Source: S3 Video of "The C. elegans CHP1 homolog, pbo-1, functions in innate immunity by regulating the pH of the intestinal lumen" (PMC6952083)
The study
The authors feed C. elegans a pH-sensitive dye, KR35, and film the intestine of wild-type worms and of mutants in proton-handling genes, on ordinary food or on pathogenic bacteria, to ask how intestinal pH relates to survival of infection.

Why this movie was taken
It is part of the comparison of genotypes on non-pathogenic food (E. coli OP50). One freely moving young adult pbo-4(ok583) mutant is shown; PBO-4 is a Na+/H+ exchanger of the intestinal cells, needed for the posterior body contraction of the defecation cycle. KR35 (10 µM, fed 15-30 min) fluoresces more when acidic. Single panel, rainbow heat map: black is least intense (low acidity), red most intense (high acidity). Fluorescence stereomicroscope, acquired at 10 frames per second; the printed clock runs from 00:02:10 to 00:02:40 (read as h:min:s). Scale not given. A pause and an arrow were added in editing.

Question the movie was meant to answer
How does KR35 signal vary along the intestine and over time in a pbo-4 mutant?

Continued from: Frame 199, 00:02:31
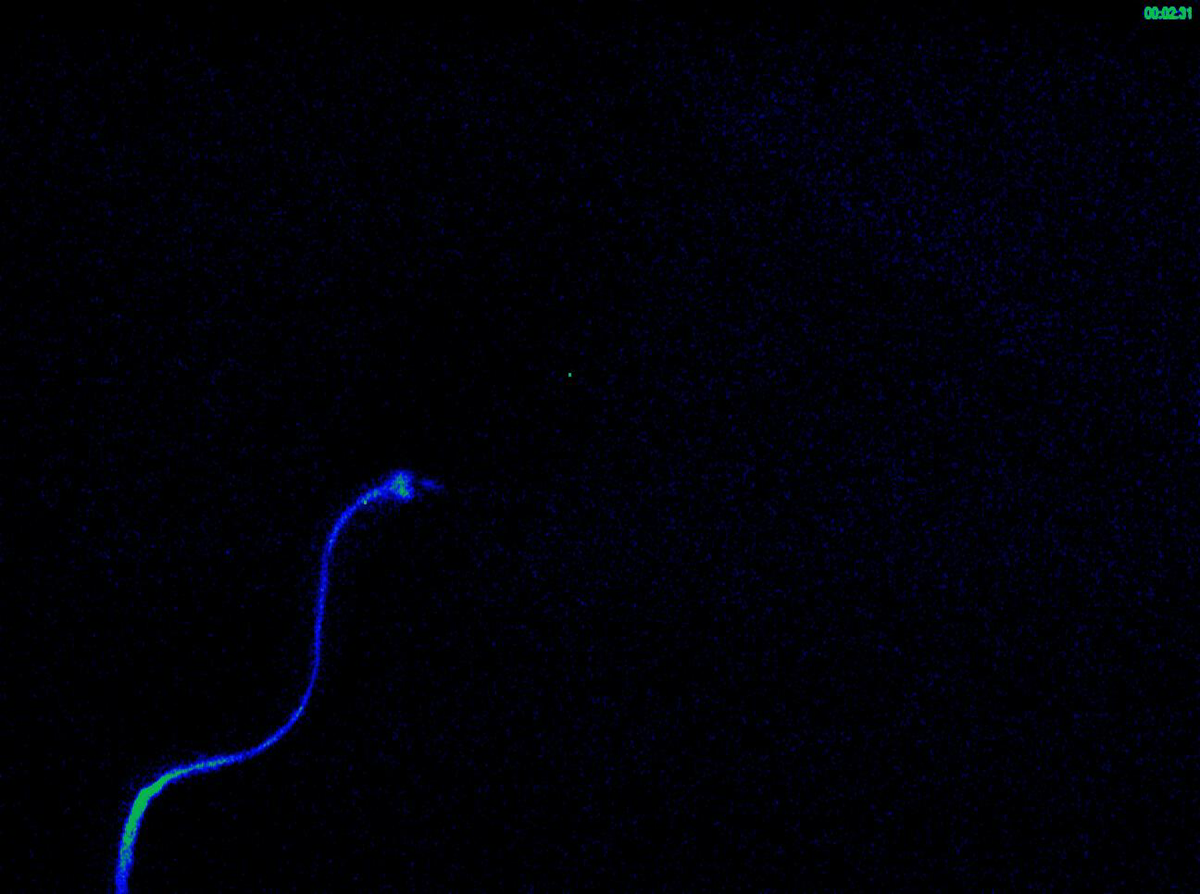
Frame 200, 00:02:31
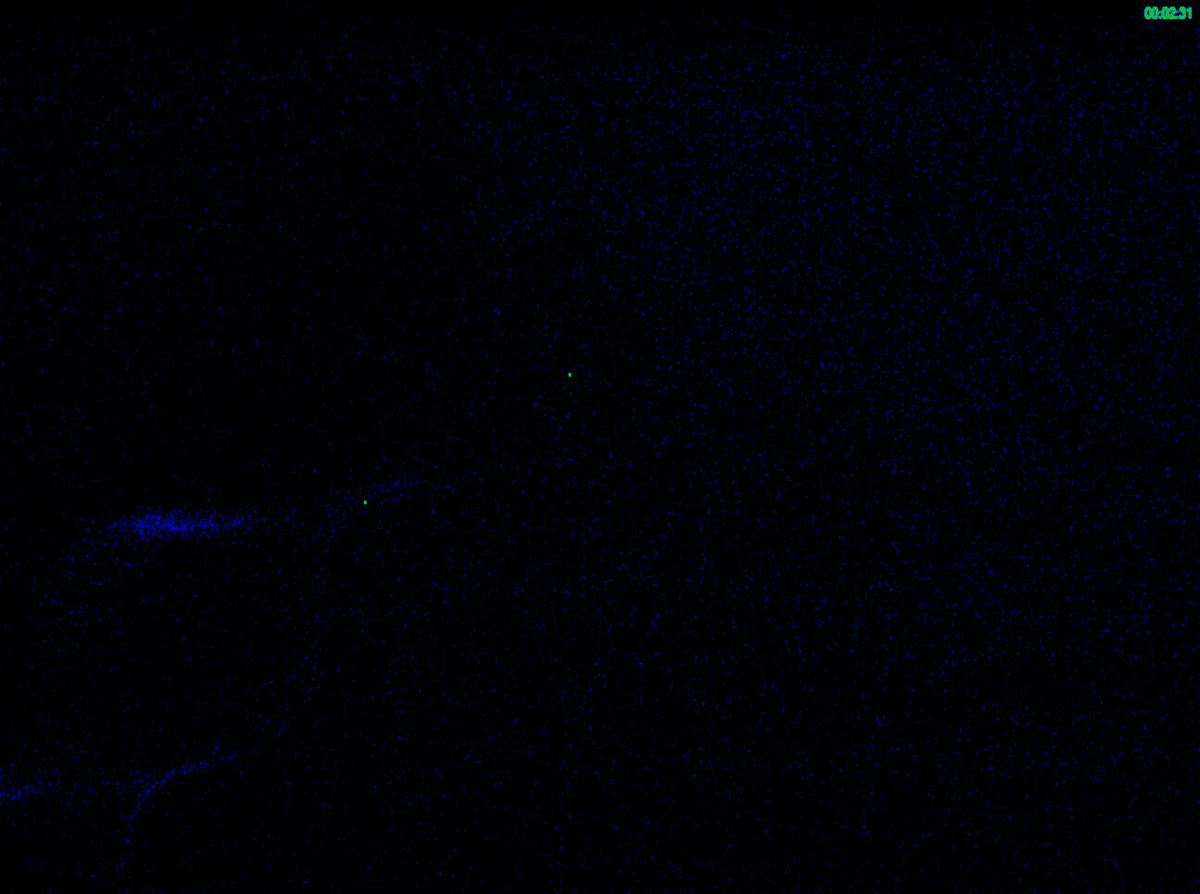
The mutant's gut probably stays in its resting acid state, although KR35 now falls almost to background along its whole visible length. Just before this the pattern was the usual one: moderate in the anterior pocket, low through the midgut, and a solid moderate posterior stretch thinning gradually toward the midgut. The loss comes within the same clock second and takes the midgut with both ends, while the body breaks into doubled, displaced streaks. Motion smear therefore explains it better than every region losing luminal protons at once, which would need far faster neutralisation than the seconds known for defecation-cycle transitions.

The strongest remaining streak cannot be assigned securely to one gut region, so it does not mark a new acid site or a moving front. The tail end is out of view, so a posterior contraction cannot be judged here. Whether the two-ended pattern survives must wait for a sharp view.

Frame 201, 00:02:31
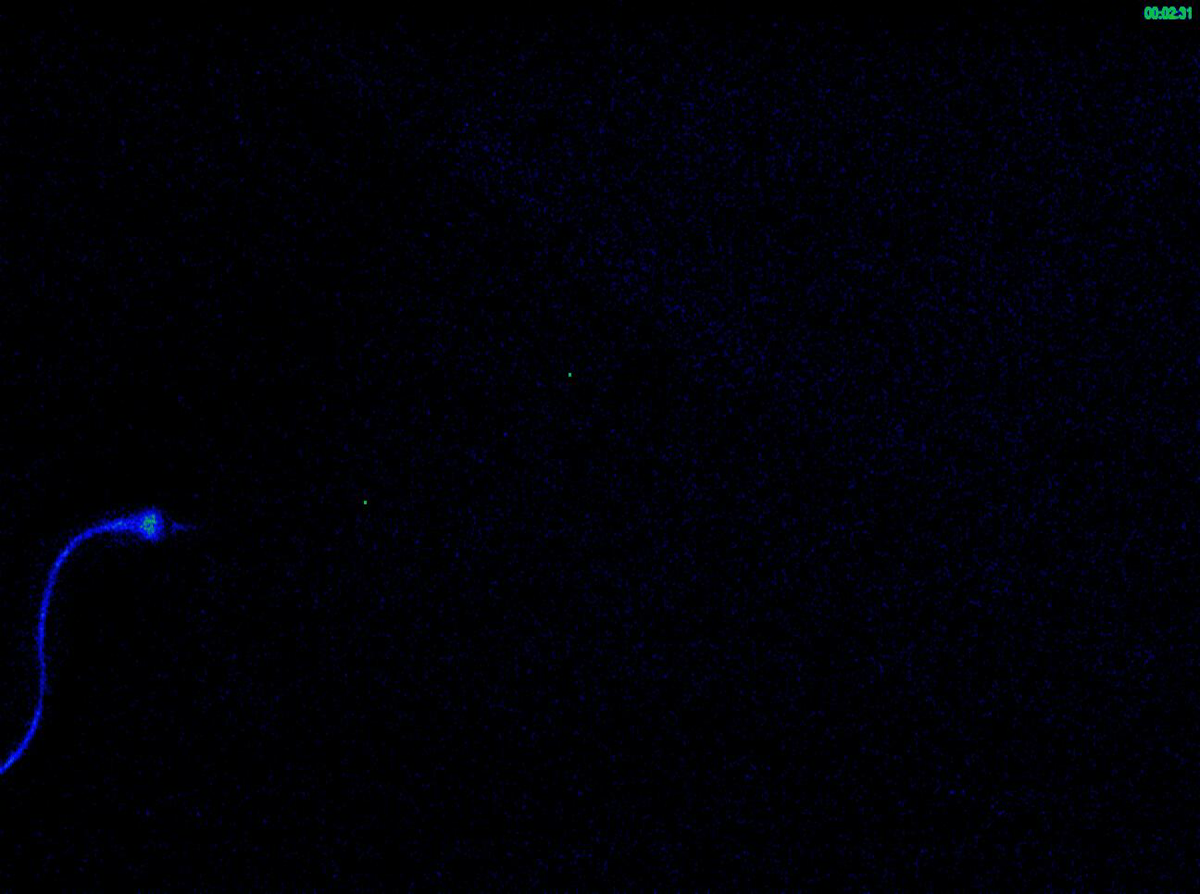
The mutant's anterior gut still holds its acid contents, so the near-total loss of signal just before was motion smear, as suspected. Within the same clock second KR35 is back to moderate in the core of the anterior pocket and speckled in the short lumen behind it, and the midgut again carries its low, continuous signal. Such a recovery at several sites at once would be far too fast for proton pumps to rebuild a lost gradient.

The pocket lies just behind the faint, probably pharyngeal thread, and no acid front crosses the part of the midgut in view. The pocket is not brighter than in earlier sharp views, so no anterior acid transition has begun.

The posterior gut is now out of view, which leaves its acid stretch and any posterior contraction unassessed. The anterior gut and visible midgut are probably still in the resting phase, about 21 seconds into the clip.

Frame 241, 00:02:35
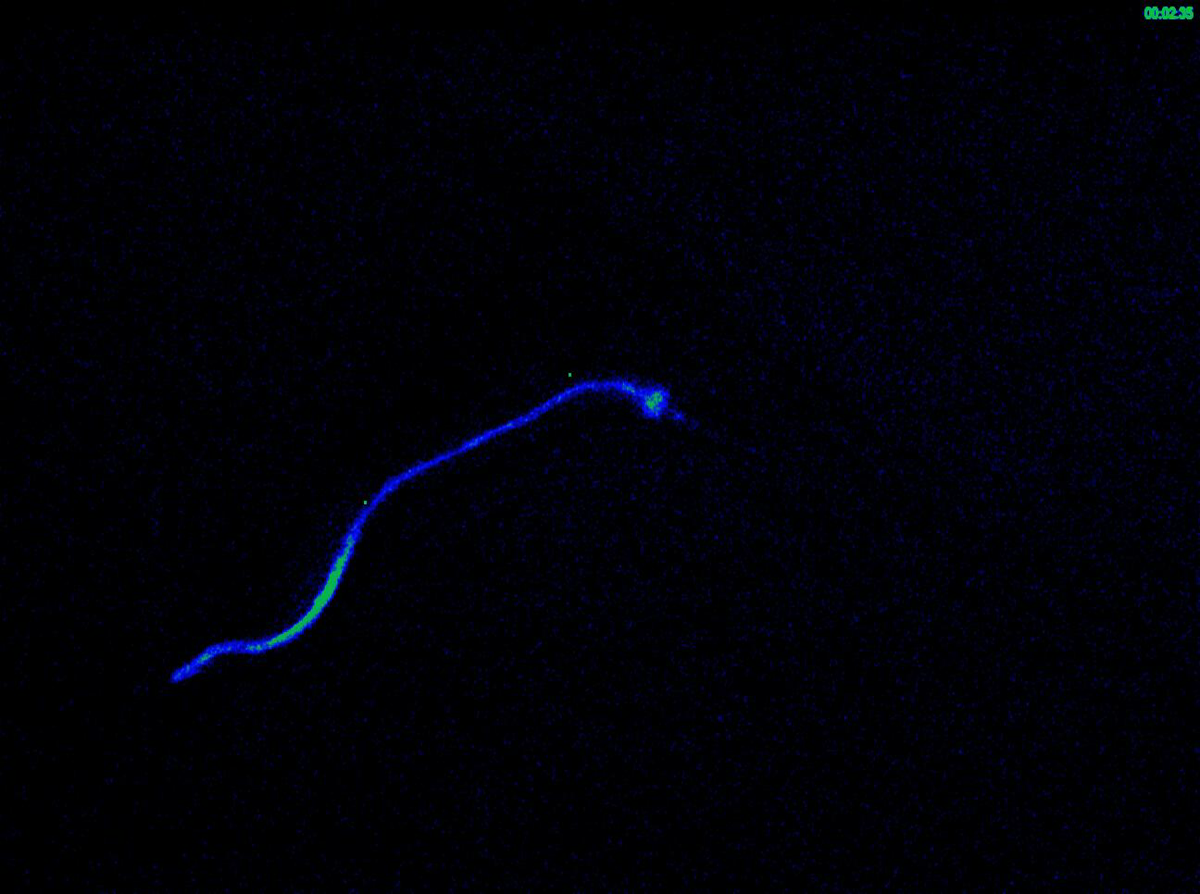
The mutant's posterior gut is back in view and still holds its acid stretch, so the two-ended pattern has survived to about 25 seconds into the clip without a proton transition. In sharp views KR35 is solidly moderate over roughly a quarter of the gut, from about three fifths of the way to the tail, with only speckled signal behind it. The midgut stays low and the anterior pocket keeps its moderate core, dimming only with motion smear.

The posterior signal is more continuous than the patchy stretch seen early on. Continued pumping or packing of dyed contents could have filled it, as could better focus, but its front has not advanced like a wave.

Bends pass through the stretch in alternating directions while pocket-to-tail length stays nearly constant at moments spread across about three seconds, so no posterior contraction is evident. This still fits the interval between cycles, which in wild type exceeds the whole clip.

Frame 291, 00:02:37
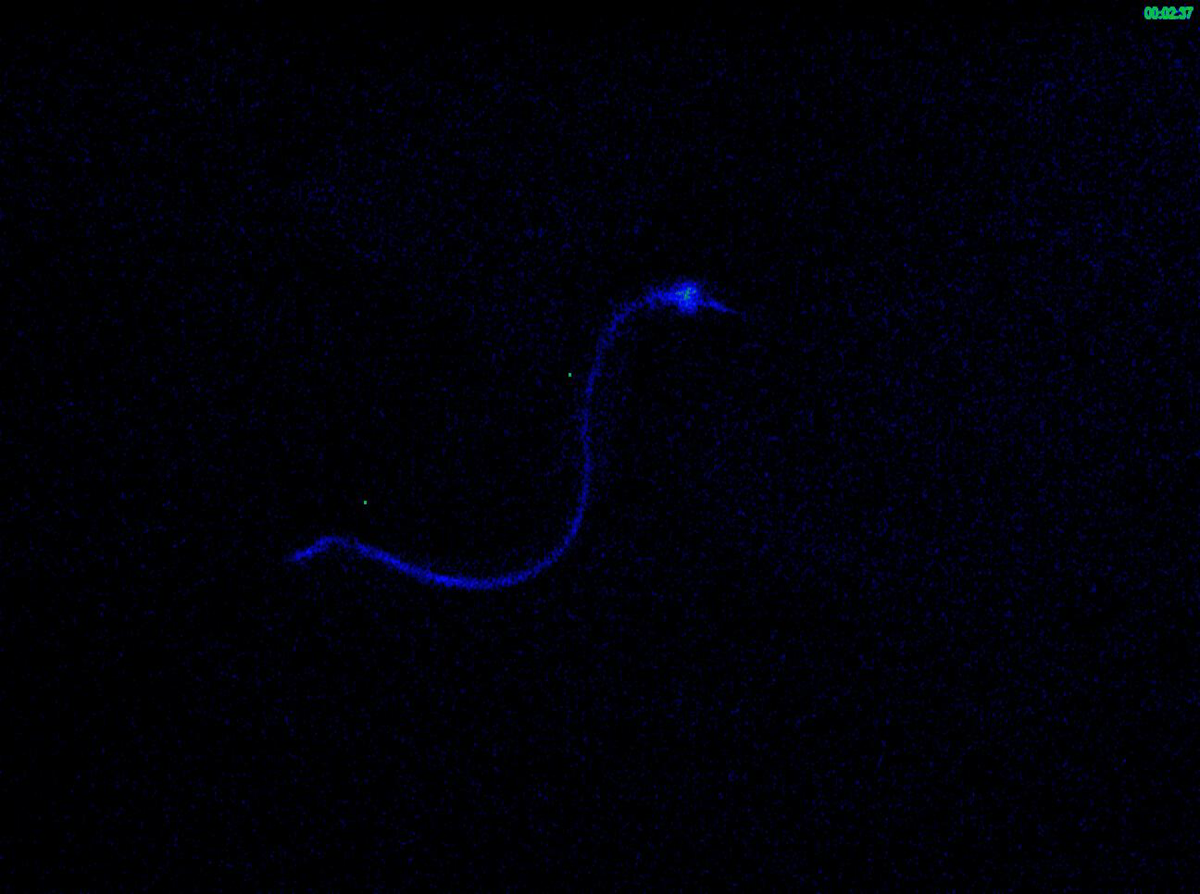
The mutant's gut leaves its resting state: it loses most of its posterior acid signal in about a second and a half, far too slowly for motion smear. KR35 weakens first at the front of the posterior stretch, then falls by about two thirds along it and by almost half in the midgut, while the anterior pocket ends only about a fifth lower. The gut does not broaden and the signal summed across it falls too, so defocus explains little. A loss this regional is not bleaching either.

This is probably the mutant's defecation-cycle proton transition. In the companion wild-type film the posterior signal falls about as fast, while a front fills the anterior gut to the top of the scale. Protons are thought to enter the cells once per cycle, partly with dipeptides through OPT-2 (PMC9374441). Here no front crosses the midgut and the pocket does not brighten. The authors' arrow marks that pocket, the place where their wild-type arrow marks maximum anterior acidity, yet it holds only scattered moderate signal. That agrees with earlier KR35 reports of defective anterior acidification without PBO-4 (PMC9374441). The arrow sits on one image held for about three seconds, so the steady posture there is not extra evidence.

Pocket-to-tail length dips by about 3% for under a second as the head swings, then recovers. No distinct posterior contraction accompanies the loss, as expected without PBO-4, though a weak one could be missed.

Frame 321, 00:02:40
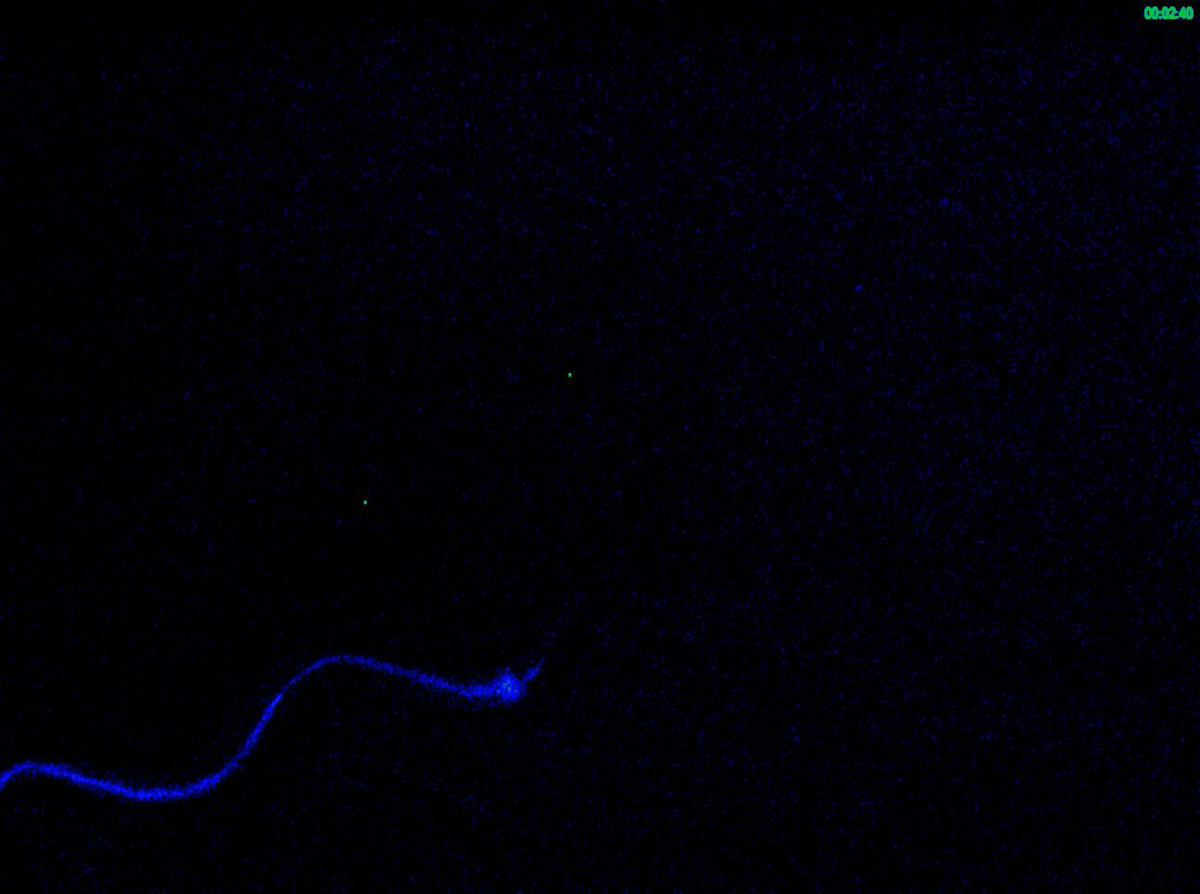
The mutant's gut rebuilds part of its posterior acid signal and probably expels some contents, which fits the end of a defecation cycle. KR35 in the posterior stretch climbs within about a second to roughly 60% of its level before the loss, in its usual place ahead of the tail, mostly as low signal with moderate specks at 00:02:39. It largely holds that level until the body smears, then reads lower in the last views, with the tail out of view. Bleaching could not reverse like this, so posterior cells are probably pumping protons back, although focus may add to the change.

At 00:02:39 a faint streak appears just behind the tail, separate from the gut, and is left behind as the worm moves on. It is probably dyed contents leaving the anus, some three to four seconds after the posterior loss began, about the delay expected for expulsion. The gut trace is about 5% shorter at that moment, which may be the emptied rectal end rather than a body contraction.

The anterior pocket drops by about 40% for a second as the head swings and blurs, then regains speckled moderate signal. The midgut stays low and no front reaches the pocket, so the cycle appears to pass without strong anterior acidification.

Forward crawling continues. A weak posterior contraction cannot be excluded, and one cycle in one animal cannot show that PBO-4 loss always has this effect.

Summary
The intestinal cells acidify their lumen with apical V-ATPases. In wild type, a calcium wave times defecation about every 45-50 s, and PBO-4 exports protons basolaterally to make posterior muscle contract. In this pbo-4 mutant the gut holds an uneven acid pattern from 00:02:10 to about 00:02:35. KR35 is moderate in the pocket behind the pharynx, low through the midgut and moderate in the posterior gut. The posterior stretch goes from patchy to nearly solid by about 00:02:20, its front fixed a little over three fifths of the way to the tail; the pocket weakens by about a quarter from 00:02:28. Abrupt losses, as at 00:02:19 and 00:02:23, are motion smear. From 00:02:35 to 00:02:37 the posterior signal falls by about two thirds in a second and a half, and the midgut dims too. No front moves forward and the pocket does not brighten. The posterior signal then partly recovers, and at 00:02:39 a faint streak left behind the tail is probably expelled contents. Body-wall muscle drives forward crawling throughout, and no distinct posterior contraction is seen.

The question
The movie answers this fairly well for one animal. Along the gut, signal is moderate at both ends and low between them at rest (00:02:10, 00:02:31). Over time, the gut probably passes through one defecation cycle near 00:02:35-00:02:39, in which posterior acid is lost without anterior acid being gained. In the authors' wild-type companion film the posterior loss is about as fast, but a front fills the anterior gut to the top of the scale for about 4 s. The arrow at 00:02:37 marks the pocket, on a single image held for about three seconds; it has only scattered moderate signal. This agrees with KR35 reports of defective anterior acidification in pbo-4, although another dye showed normal global oscillations (PMC9374441). One cycle in one animal cannot give the frequency or the cycle length. KR35 intensity also depends on dye amount, lumen width and focus, and the dye is dark above about pH 5.5, so milder anterior changes would be missed.

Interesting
1. Posterior acid loss and anterior acid gain come apart (00:02:35-00:02:37). The calcium wave may still trigger proton uptake in posterior cells, while anterior proton release needs PBO-4, which has also been found on the apical membrane (PMC9374441). I am confident of the regional loss and fairly confident that it is the cycle. Imaging intestinal calcium and luminal pH together over several cycles, with PBO-4 restored to the apical or basolateral membrane only, would test this.

2. A streak is left behind the tail at 00:02:39, three to four seconds after the posterior loss began. Expulsion may follow the cycle without a strong posterior contraction. Confidence is moderate, because the streak is faint. Filming the tail in bright field with KR35 would settle it.

3. The posterior acid stretch keeps a fixed front while whole bends pass over it, and becomes more continuous by about 00:02:20. Posterior cells may pump more protons there, or packed contents may stay put. I am confident of the persistence but not of the cause, since patchiness also varies with posture. Feeding KR35 with a pH-insensitive dye and taking the ratio would separate acidity from dye load; vha-6 knockdown would test pumping.

